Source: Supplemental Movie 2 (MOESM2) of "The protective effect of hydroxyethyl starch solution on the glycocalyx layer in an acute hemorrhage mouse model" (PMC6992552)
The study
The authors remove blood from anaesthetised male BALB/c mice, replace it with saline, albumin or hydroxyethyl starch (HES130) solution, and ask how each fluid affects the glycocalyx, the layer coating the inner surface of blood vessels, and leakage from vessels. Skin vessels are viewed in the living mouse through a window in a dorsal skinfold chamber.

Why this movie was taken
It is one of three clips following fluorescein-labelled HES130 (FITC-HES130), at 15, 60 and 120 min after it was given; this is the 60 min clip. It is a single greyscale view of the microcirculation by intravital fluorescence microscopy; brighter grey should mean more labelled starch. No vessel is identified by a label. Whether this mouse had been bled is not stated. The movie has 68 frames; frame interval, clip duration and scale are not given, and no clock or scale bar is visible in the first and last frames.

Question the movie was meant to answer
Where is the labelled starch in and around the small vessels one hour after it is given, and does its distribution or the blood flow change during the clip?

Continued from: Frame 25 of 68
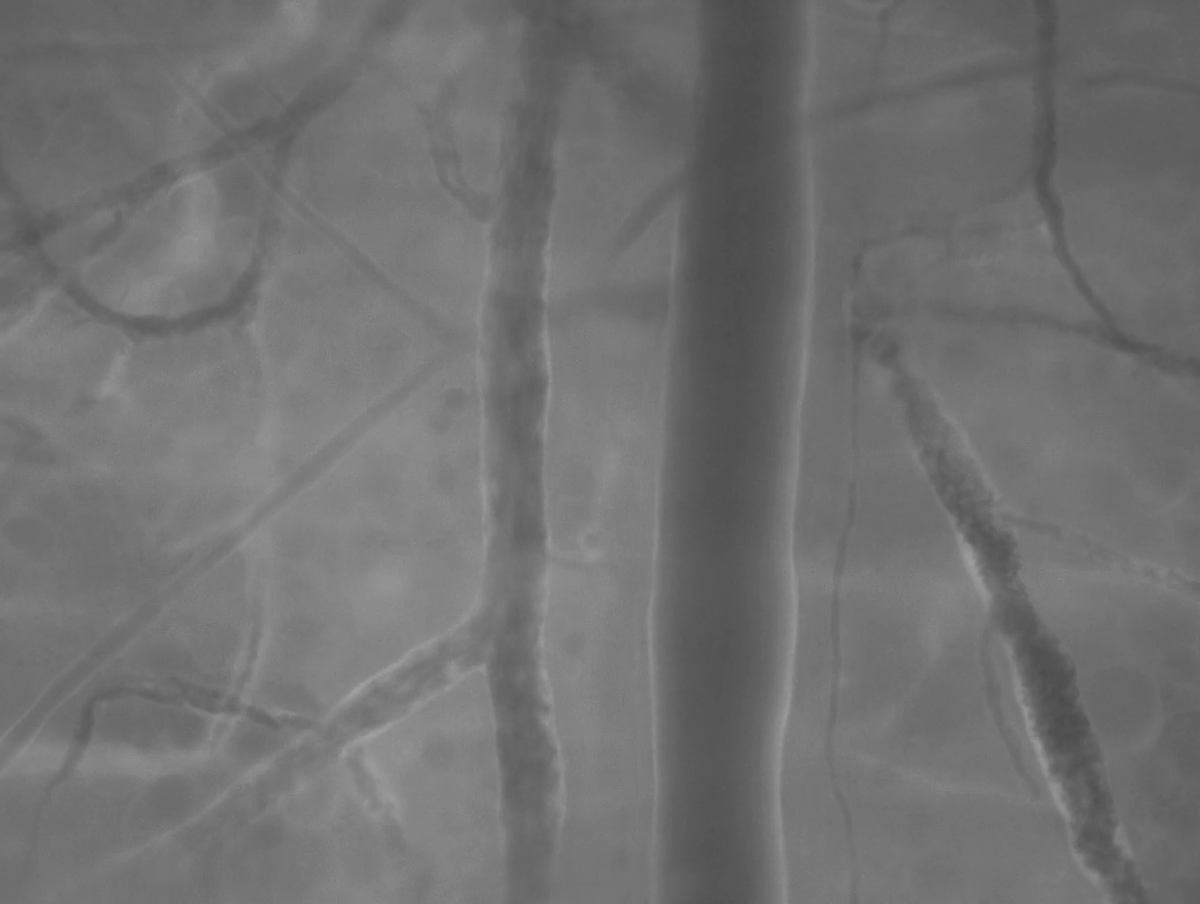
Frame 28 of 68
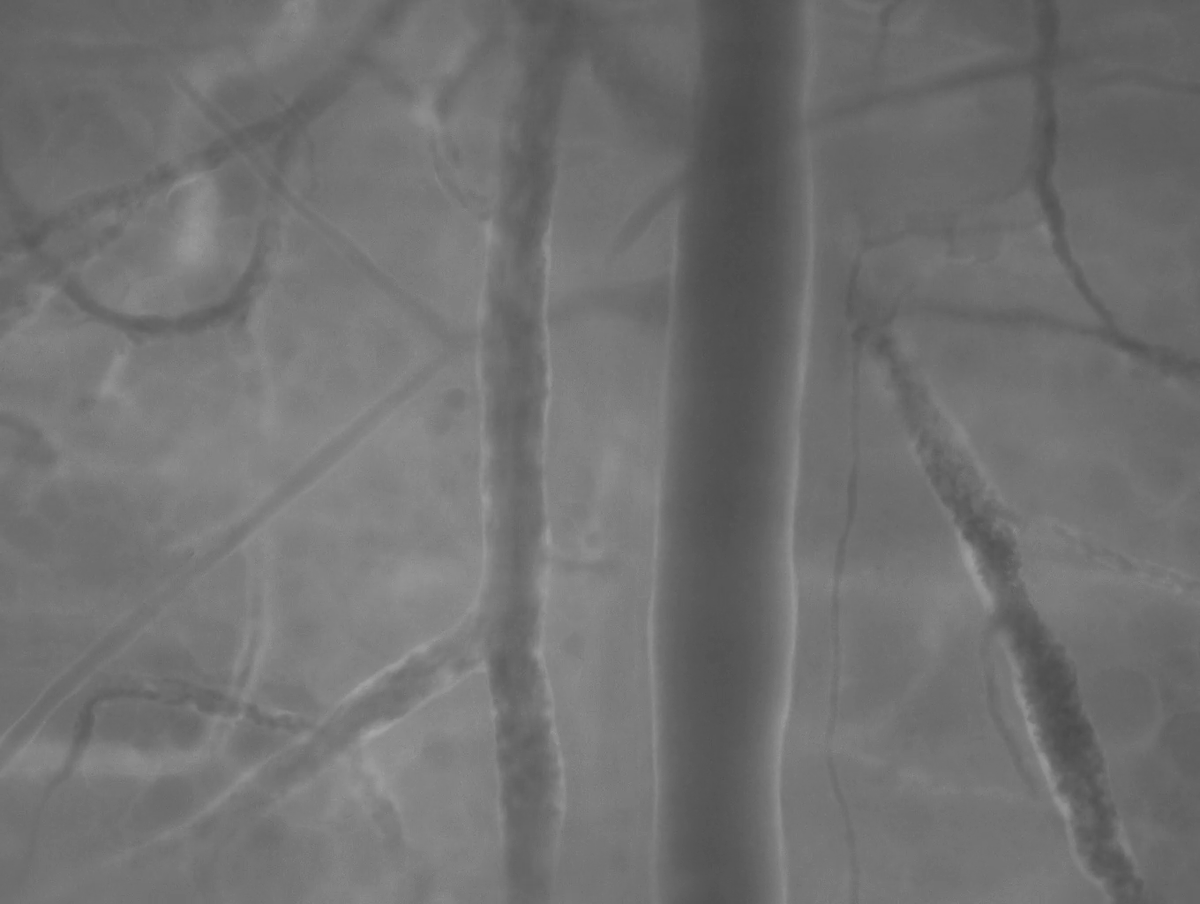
Red cells are draining through the slender branch into the mid-sized vessel in separate trains. The dark cells left near the junction clear first, leaving a pale, outlined lumen, and then new dark columns appear in the far arms beyond the fork. Clearing toward the junction followed by refilling from the far end strengthens the venule reading, though the new cells have not yet reached the junction. A bright patch at the fork could be labelled plasma ahead of them, but it is too brief to be sure.

The thread-like capillary's plasma gap passes on into the hooked channel: a pale stretch moves away from the oblique vessel's tip along both of its limbs, and a short dark segment follows. At the tip, the rounded dark body moves up and loses its separate outline, which fits a loose cluster of red cells carried to the junction by the oblique vessel's slow, tip-directed flow.

The side branch regains a fuller red-cell core, so its supply is still fluctuating. FITC-HES130 forms no lasting new halo around these vessels.

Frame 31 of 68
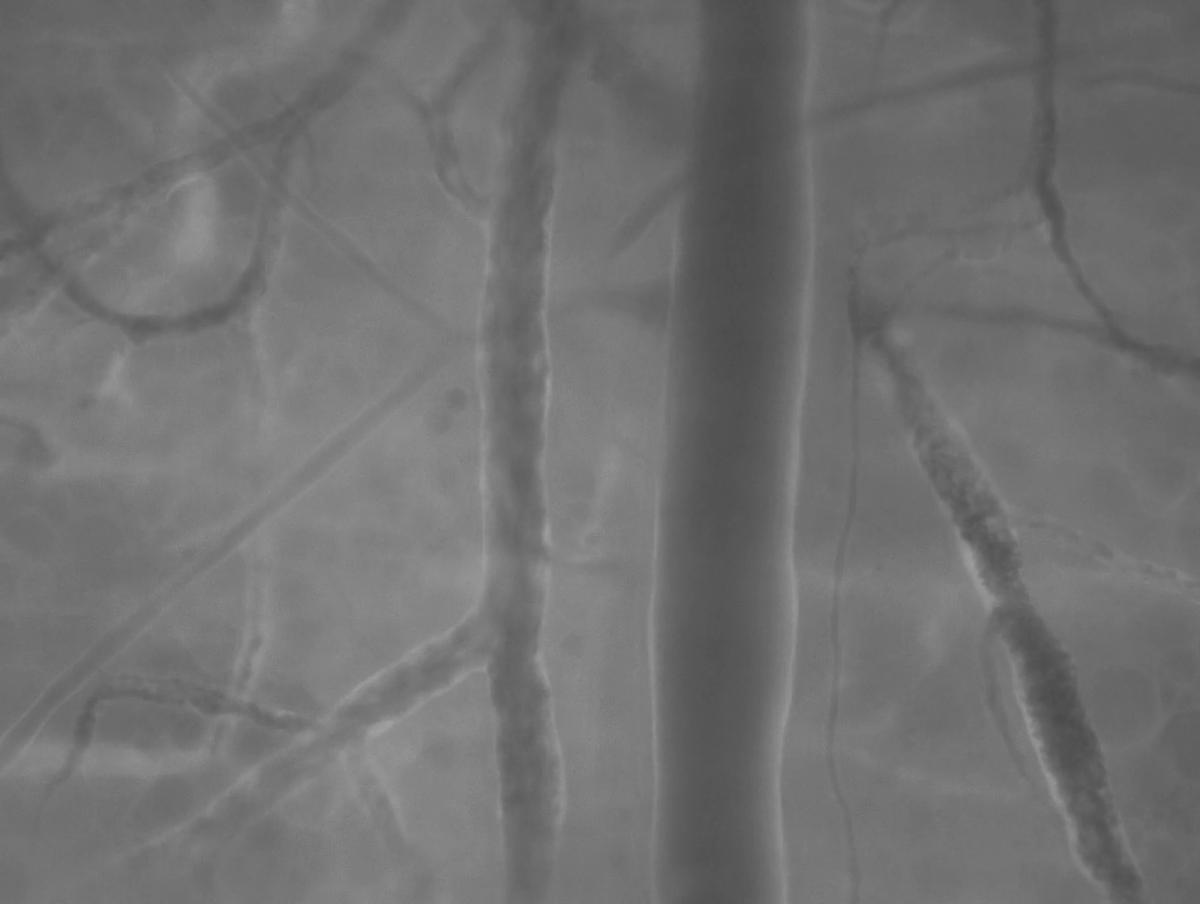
Blood is draining through the slender branch into the mid-sized vessel, and the order of events is now clear enough to call this segment a probable venule or venous-end capillary. The bright patch at the fork moves past it toward the junction, dark red cells follow from the far arms, and their column then extends nearly to the mid-sized vessel. The patch's movement argues against a fixed edge effect or leaked FITC-HES130. It is probably labelled plasma between red-cell trains, although a white cell leading the train could look similar.

The small channel below the side branch carries its pale and dark stretches toward that branch, so it too drains into the mid-sized vessel's tree. Where the hooked channel meets the oblique vessel, red cells gather into a broader dark mass while movement along the hooked channel slows. The thread-like capillary and the oblique vessel both bring cells here, so they probably arrive faster than this outlet carries them off.

FITC-HES130 shows no new spread outside the walls.

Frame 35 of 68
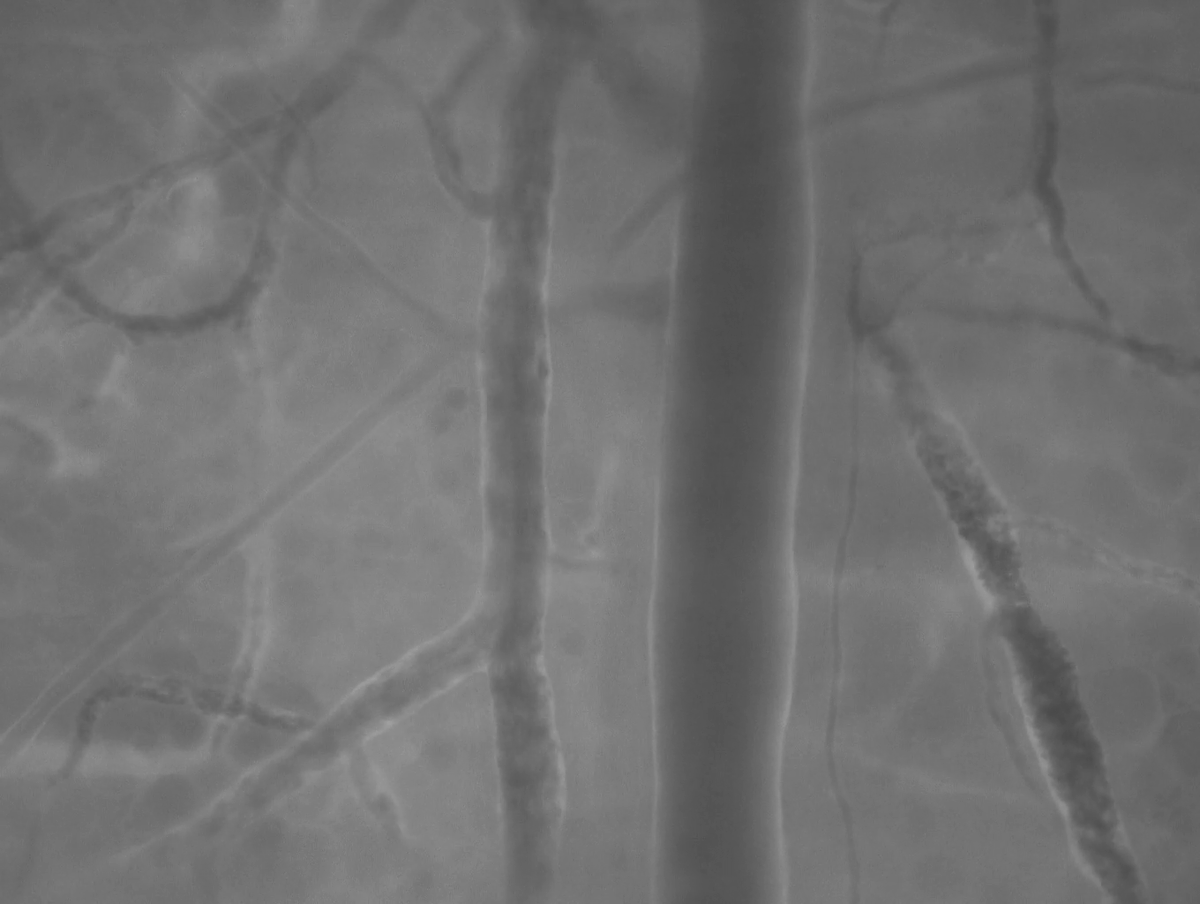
The train of red cells followed earlier has completed its run down the slender branch: its dark column now reaches the mid-sized vessel without a break. Far-end filling followed by arrival at the junction further supports drainage here, and so the venous reading.

Elsewhere red cells give way to plasma. A small vessel at the tissue's far edge, beyond the looping vessel, loses much of its dark content and shows bright margins, and the channel below the side branch changes little. The vessel that bends beyond the oblique vessel's tip now has a break in its column. These scattered changes fit uneven red-cell sharing rather than a general fall in flow.

The dark mass at the oblique vessel's tip has shrunk, so the build-up there was temporary; its cells probably left by the hooked channel, since the oblique vessel's own cells are moving up toward the tip. Lower down, at the waist, a pale plasma-rich patch is appearing beside the fine vessel that feeds the oblique vessel, suggesting that it now brings fewer cells.

FITC-HES130 shows no new spread. The brighter margins of the emptied edge vessel follow its lumen, fitting plasma better than leakage.

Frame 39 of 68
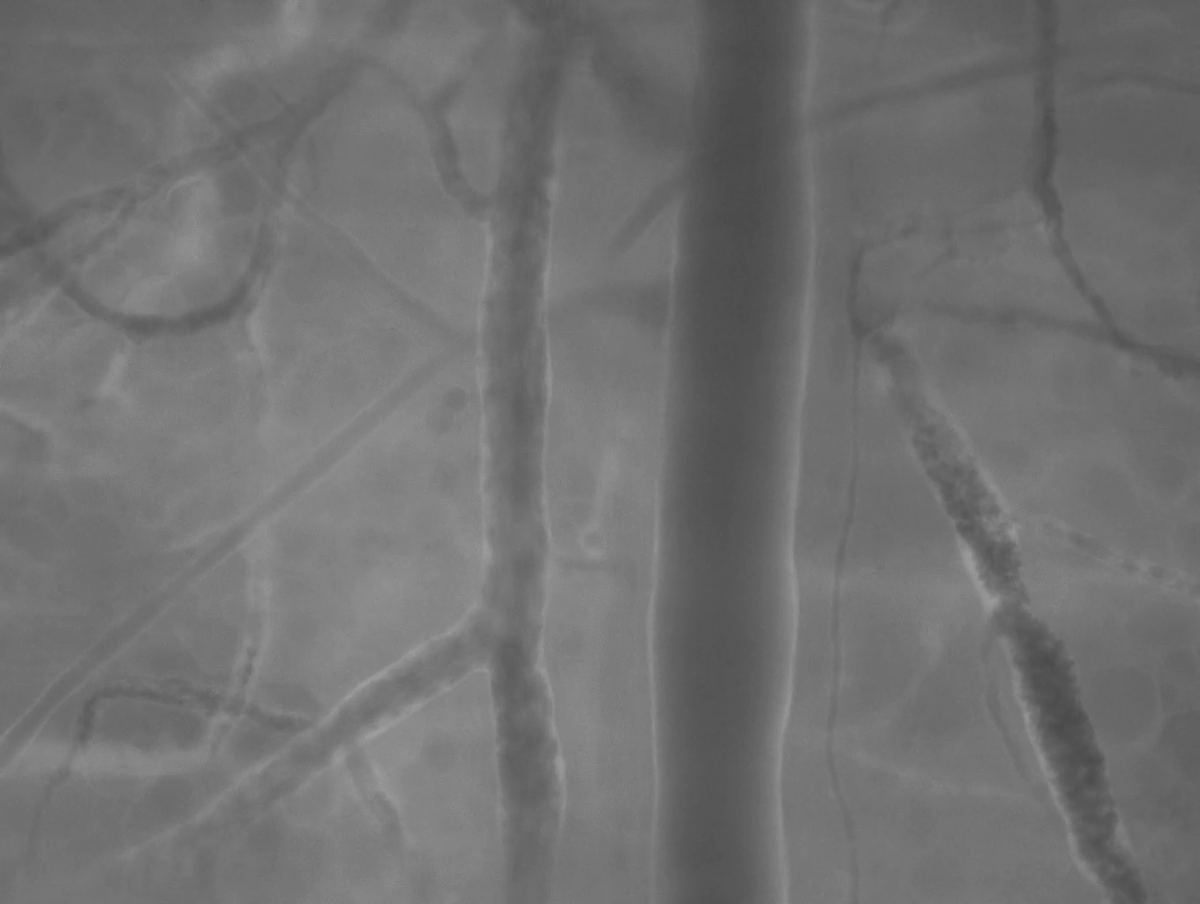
Red cells are returning to some of the channels they had left. In the bending vessel beyond the oblique vessel's tip, the break moves along the column toward the point where the hooked channel joins, and dark cells fill in behind it. That gap was therefore a passing plasma stretch, not an interruption of flow, and blood here runs toward and past the hooked channel's entry. The hooked channel regains a longer dark column, and the lower end of the capillary rising from near the side branch again carries short dark segments. Meanwhile a far arm of the slender branch loses most of its cells, as the supply there fluctuates.

The emptied vessel at the tissue's far edge is informative: its bright margins and the bright patch beside it fade over these frames. Starch leaked into tissue would be expected to linger or spread outward, so the fading favours labelled plasma moving through the lumen, although a focus shift could contribute.

The oblique vessel's pale patch at the waist grows where its feeder enters, as plasma-rich blood arrives and creeps toward the tip. FITC-HES130 shows no new halo around these vessels.

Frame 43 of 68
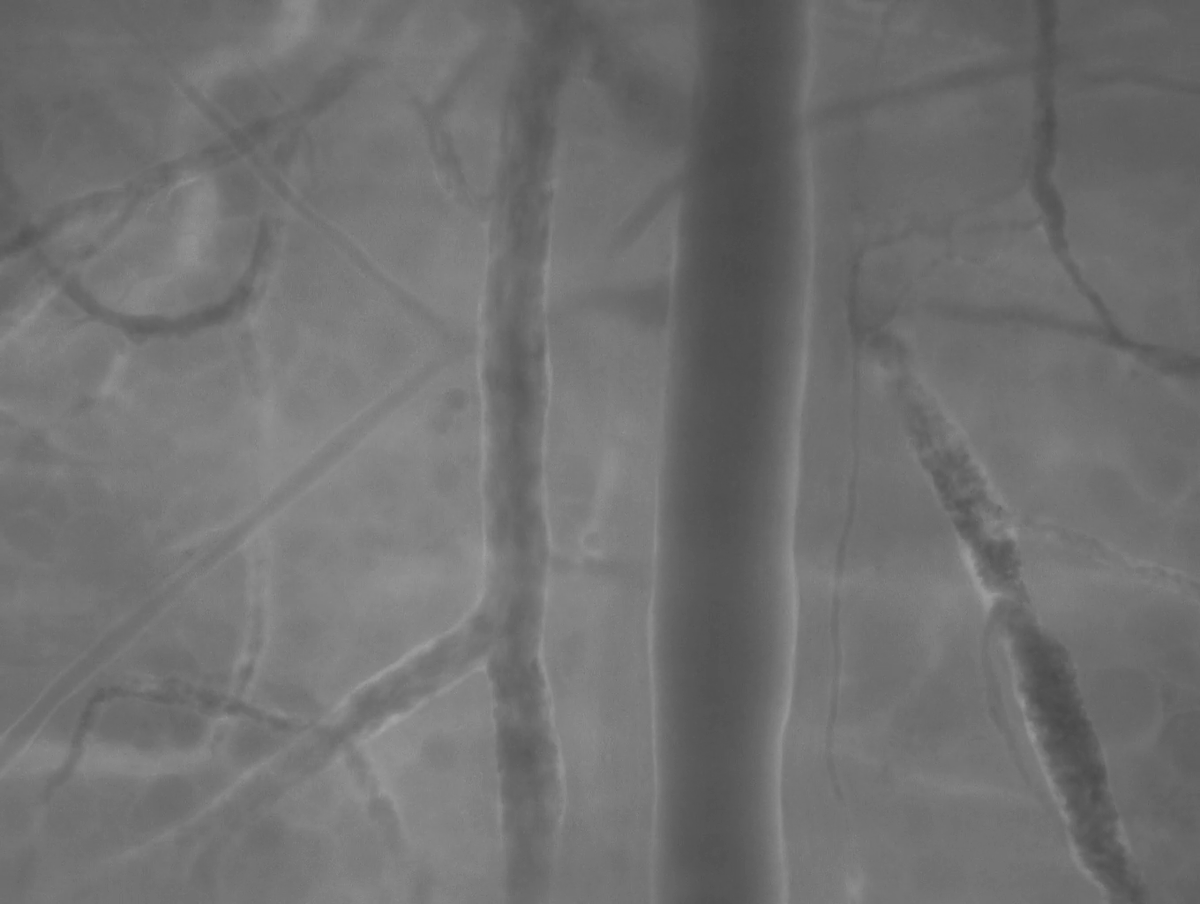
A new plasma-rich stretch is entering the thread-like capillary, supporting continued flow toward the oblique vessel's tip. The lower red-cell column, previously traceable to the tissue edge, now breaks off and leaves a pale lumen with a small bright body behind it. This is probably labelled plasma, perhaps with a white cell, but its movement has not yet been followed.

Red cells also run low along the route into the slender branch. Its left arm, which reaches toward the looping vessel's network, has emptied. Within the branch the column becomes patchy and clears near the mid-sized vessel, as expected when the tail of a train drains out. The looping vessel's rising arm also opens a gap that persists over several frames; whether one plasma stretch links these sites is a guess. Elsewhere the hooked channel's chain becomes more continuous, so supply is redistributed rather than generally reduced.

The oblique vessel's waist is now markedly pale beside its feeder, while grain above and below it still creeps apart. FITC-HES130 forms no new halo around emptied or filled lumens.

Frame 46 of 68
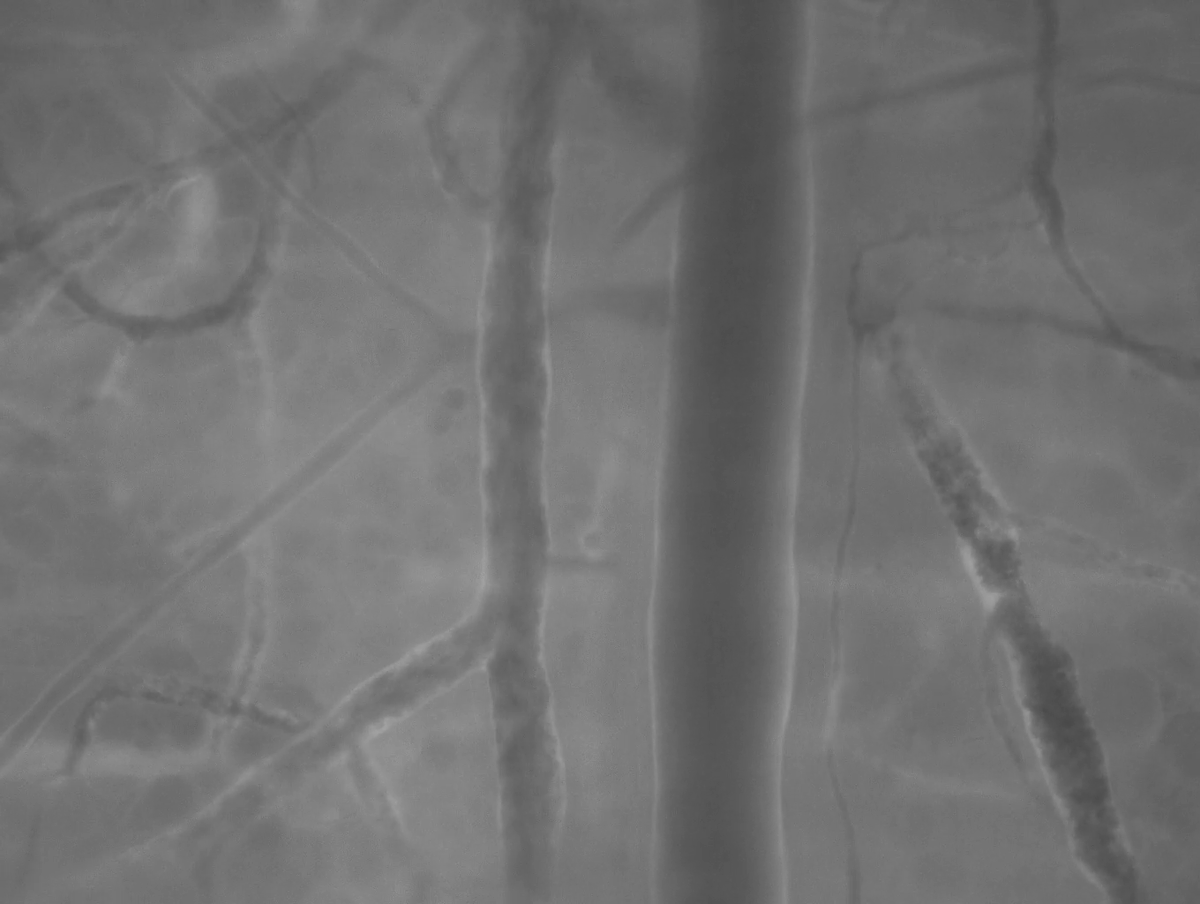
Red cells and plasma keep moving through the thread-like capillary toward the oblique vessel, which now settles the question left open last time: the small bright body behind the broken column was mobile. It advances up the capillary in broadly even steps and stretches into a pale gap, while a dark red-cell column re-forms behind it. A second gap taking the same route supports a sustained pressure difference. FITC-HES130-labelled plasma remains its likeliest content, though a white cell may have been part of it.

The looping vessel's rising arm closes its gap, and the slender branch regains a column reaching the mid-sized vessel, with its left arm faintly dark again. That shortage was therefore temporary. In the short link lower between the widest and mid-sized vessels, red cells clear from the wide-vessel side and remain beside the mid-sized one, tentatively suggesting flow that way.

Red cells again gather at the oblique vessel's tip, where its own slow stream meets the thread-like capillary's. A plasma-rich notch persists at the waist beside the feeder. FITC-HES130 shows no new spread beyond the walls.

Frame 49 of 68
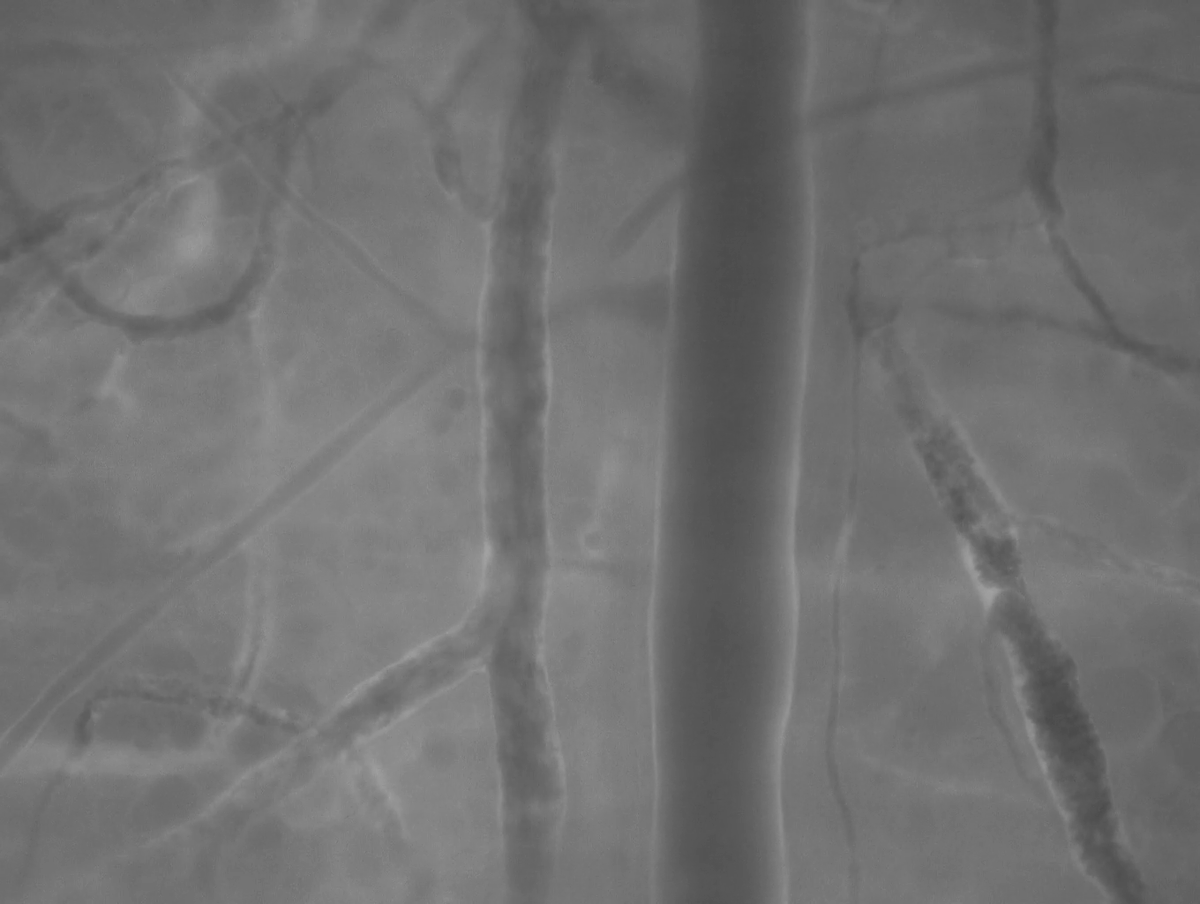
The thread-like capillary keeps delivering blood toward the oblique vessel's tip at a steady pace: its second pale gap climbs by similar steps in each frame while dark red cells follow without a break. The repeat of the first gap's passage makes sustained one-way flow here secure.

The lower link between the widest and mid-sized vessels has exchanged its red cells. The train beside the mid-sized vessel thins and clears, and a fainter column then appears on the wide-vessel side. A train draining into the mid-sized vessel with another entering behind it would fit the direction suggested earlier, although cells drifting back toward the widest vessel could look similar. In the bending vessel another pale gap passes toward the hooked channel's entry, repeating the earlier one.

The slender branch runs low again, with a compact dark cluster below its fork and a pale lumen at its junction, probably the front of the next train. At the oblique vessel's tip the gathered cells disperse, while the pale notch at its waist stays open as slow streams part on either side of it.

FITC-HES130 still shows no new spread outside the walls.

